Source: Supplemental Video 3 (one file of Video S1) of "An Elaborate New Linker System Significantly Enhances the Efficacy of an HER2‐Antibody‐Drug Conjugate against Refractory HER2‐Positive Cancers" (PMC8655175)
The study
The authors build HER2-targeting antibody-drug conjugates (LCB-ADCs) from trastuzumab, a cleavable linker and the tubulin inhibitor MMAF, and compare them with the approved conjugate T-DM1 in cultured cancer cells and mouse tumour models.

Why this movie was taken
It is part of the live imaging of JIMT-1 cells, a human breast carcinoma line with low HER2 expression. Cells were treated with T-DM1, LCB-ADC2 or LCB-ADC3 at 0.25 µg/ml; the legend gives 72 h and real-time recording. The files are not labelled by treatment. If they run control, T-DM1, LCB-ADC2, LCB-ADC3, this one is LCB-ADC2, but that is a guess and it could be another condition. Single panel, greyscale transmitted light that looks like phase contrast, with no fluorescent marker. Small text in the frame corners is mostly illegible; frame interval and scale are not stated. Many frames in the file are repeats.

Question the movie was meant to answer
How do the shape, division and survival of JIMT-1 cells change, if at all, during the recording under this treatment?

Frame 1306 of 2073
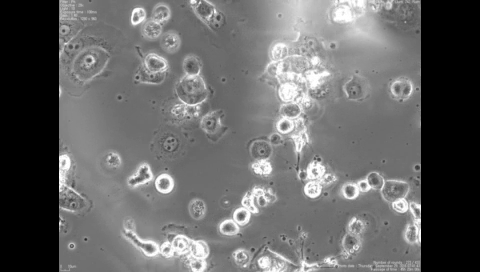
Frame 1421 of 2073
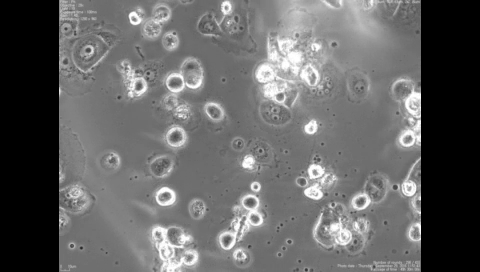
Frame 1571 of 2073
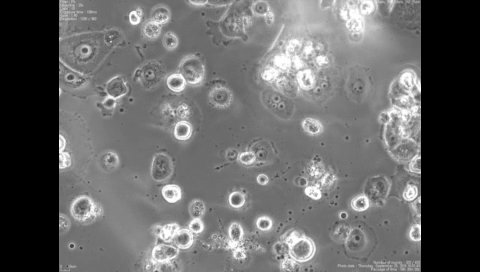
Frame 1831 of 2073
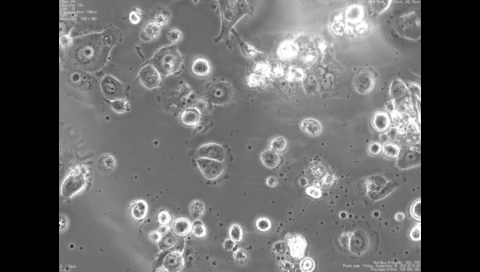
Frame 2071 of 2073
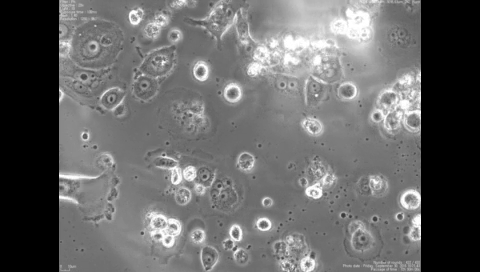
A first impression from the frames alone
Nucleus-like compartments in a surviving cell become fewer and larger over about 20 h. Seen: at 1302-1538 this flat cell holds roughly five small round compartments, several with a single dark nucleolus. From about 1657 to 1893 it shows about three or four clearly larger, paler compartments, and it is still attached at 2011. Established: cells that leave mitosis without segregating chromosomes can form many micronuclei. Inference: the earlier notes use this as evidence for multinucleation but do not explain the change in size and number. Micronuclei could be fusing, swelling, or growing through DNA replication, and each would predict a different long-term fate. Nucleoli in several compartments would suggest that they remain transcriptionally active.

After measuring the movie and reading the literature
Some small nuclei enlarge in one surviving cell
In one drug-exposed cancer cell that survives, the two nucleus-like compartments that could be measured slowly enlarge over about 15 hours, as does one of two in a neighbouring cell, but the claimed fall in their number is not shown because part of the cell is hidden and small ones are still there later.

What cannot be tested comes first. The movie has no DNA, envelope or replication label; volume is not available, and the mitosis that gave this cell its several compartments is hidden under a round cell. Cause and mechanism are therefore inference.

The cell itself is clear: a flat cell under the right edge of a pile of refractile cells. About five small rings, most with a dark nucleolus-like spot, are visible at 1421-1429, and three much larger compartments at 1745-1813. Blurred on-screen text gives about 72 h in 433 rounds.

The size half is supported, narrowly. Two compartments were measurable from 1485 to 1933. A circle fit checked on synthetic discs gives radius 3.6 to 4.7 px and 3.3 to 4.25 px. Keeping poor fits weakens the trends (rho 0.37 and 0.52) and raises the first window of one compartment to 4.0 px; from 1550 onward its rise, 3.6 to 4.65 px, stands. Two contour methods gave no rise for that compartment, with visible tracking errors. The third large compartment could not be measured. In a neighbouring multinucleated cell one of two compartments enlarges and one stays flat in the filtered fits. Over the shared window the second compartment here grew less than the growing neighbour, so this cell is not special. A nearby dead cell also became slightly sharper, so flattening or optics may contribute. Count: three of four measurable compartments, two cells, one movie.

The number half is not supported. The visible count falls from five to three at 1429-1461, but a round cell covers the cluster, a third large compartment emerges from beneath it at 1621-1633, and at 1745-1813 three large and two small bodies are visible, again about five. No joined outline or step in size was seen. Fusion is not excluded.

The best reading is ordinary enlargement of separate nuclei after a failed mitosis. Nucleolus-like spots favour nuclei over vacuoles but do not prove transcription.

A similar multi-compartment cell occurs in s003; none was noticed in sampled frames of s001 and s002. Growth was not measured there, and treatments are unlabelled.

The source paper cites the movie for arrest and death; the passages, Figures 3-5 and the supplement contain no multinucleated survivors or nuclear size. The nearest opened paper already films nuclear enlargement in multinucleated survivors of paclitaxel, and multinucleated JIMT-1 cells after T-DM1 are published. What remains new is a small size record in two cells.

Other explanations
1) Fusion of compartments (about 10%): FOR, visible count 5 to 3 between 1429 and 1461, small bodies touch larger ones first. AGAINST, no joined outline or double nucleolus seen, the small body at 1437-1457 fades in place, no jump in size, about five bodies again at 1745. Needed test: unobstructed view with DNA label; cannot be run.
2) Flattening of nuclei or optical change as the main cause of larger area (about 25%): FOR, the cell is spread and area is a projection; a nearby dead cell's sharpness rose from 3.2-3.5 to 3.8-4.0 over the same period; three of four tracks in two cells rise together. AGAINST, A_1 stays flat in the filtered fits in the same field (4.6 px unfiltered at the end), and a debris speck keeps similar contrast, 19-25 grey levels, 1661-1861 (the half-height area of the speck was too small to use, 1-6 px).
3) Some pale bodies are vacuoles: plausible for small bodies without a dark spot, less so for B_L and B_M. Not separable without a stain.
4) DNA re-replication driving growth: untestable here.
5) Pre-death swelling (about 5%): late contraction and blurred nucleoli fit, but the cell stays attached to the end.

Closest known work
Nearest: PMC5177773 (opened in passages): live H2B/tubulin/FUCCI imaging of paclitaxel-treated ovarian cancer cells; multinucleated mother cells 'continued to increase in tubulin and nuclear size' and eventually died. Same: nuclear enlargement in multinucleate survivors of a microtubule drug. Differs: DNA label, other drug and line. Left as new: only a per-compartment size record in JIMT-1 by phase contrast, in two cells.
PMC8035210 (opened in passages): multinucleated cells after CENP-E inhibition; compartments differ in p21 and transcription, no PCNA foci for at least 14 h. The passages read give no size trend.
PMC3219209 (opened in passages): T-DM1 raises giant multinucleated cells in JIMT-1 xenografts. Same line and target; fixed tissue.
PMC6274067 (review, opened in passages): micro-, multi- and clustered micronuclei after slippage from microtubule poisons.
PMC9957731 (not opened; abstract): nuclear fusion among routes in polyploid giant cancer cells.

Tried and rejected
Dynamic-programming contours and a half-height contour jumped to the nucleolus or neighbours in many B_L and A_1 frames; the circle fit was then adopted, after seeing those results, so the choice was not blind. Keyframe centres were placed by hand knowing the claim. Dropping the lowest-scoring 15% of fits matters for B_L's first window; unfiltered values are given. Circle fits to B_3 (rho 0.22-0.31, not significant) and A_3 (no trend) are rejected as invalid from overlays and count neither way. A_1 before 1500 is unreliable because fits enclosed neighbours. Fusion was looked for in nearly every distinct image, 1413-1481 and 1525-1633, without finding a merger. The parent mitosis was looked for in 1001-1261 and is hidden. A second debris focus check locked onto the wrong object.

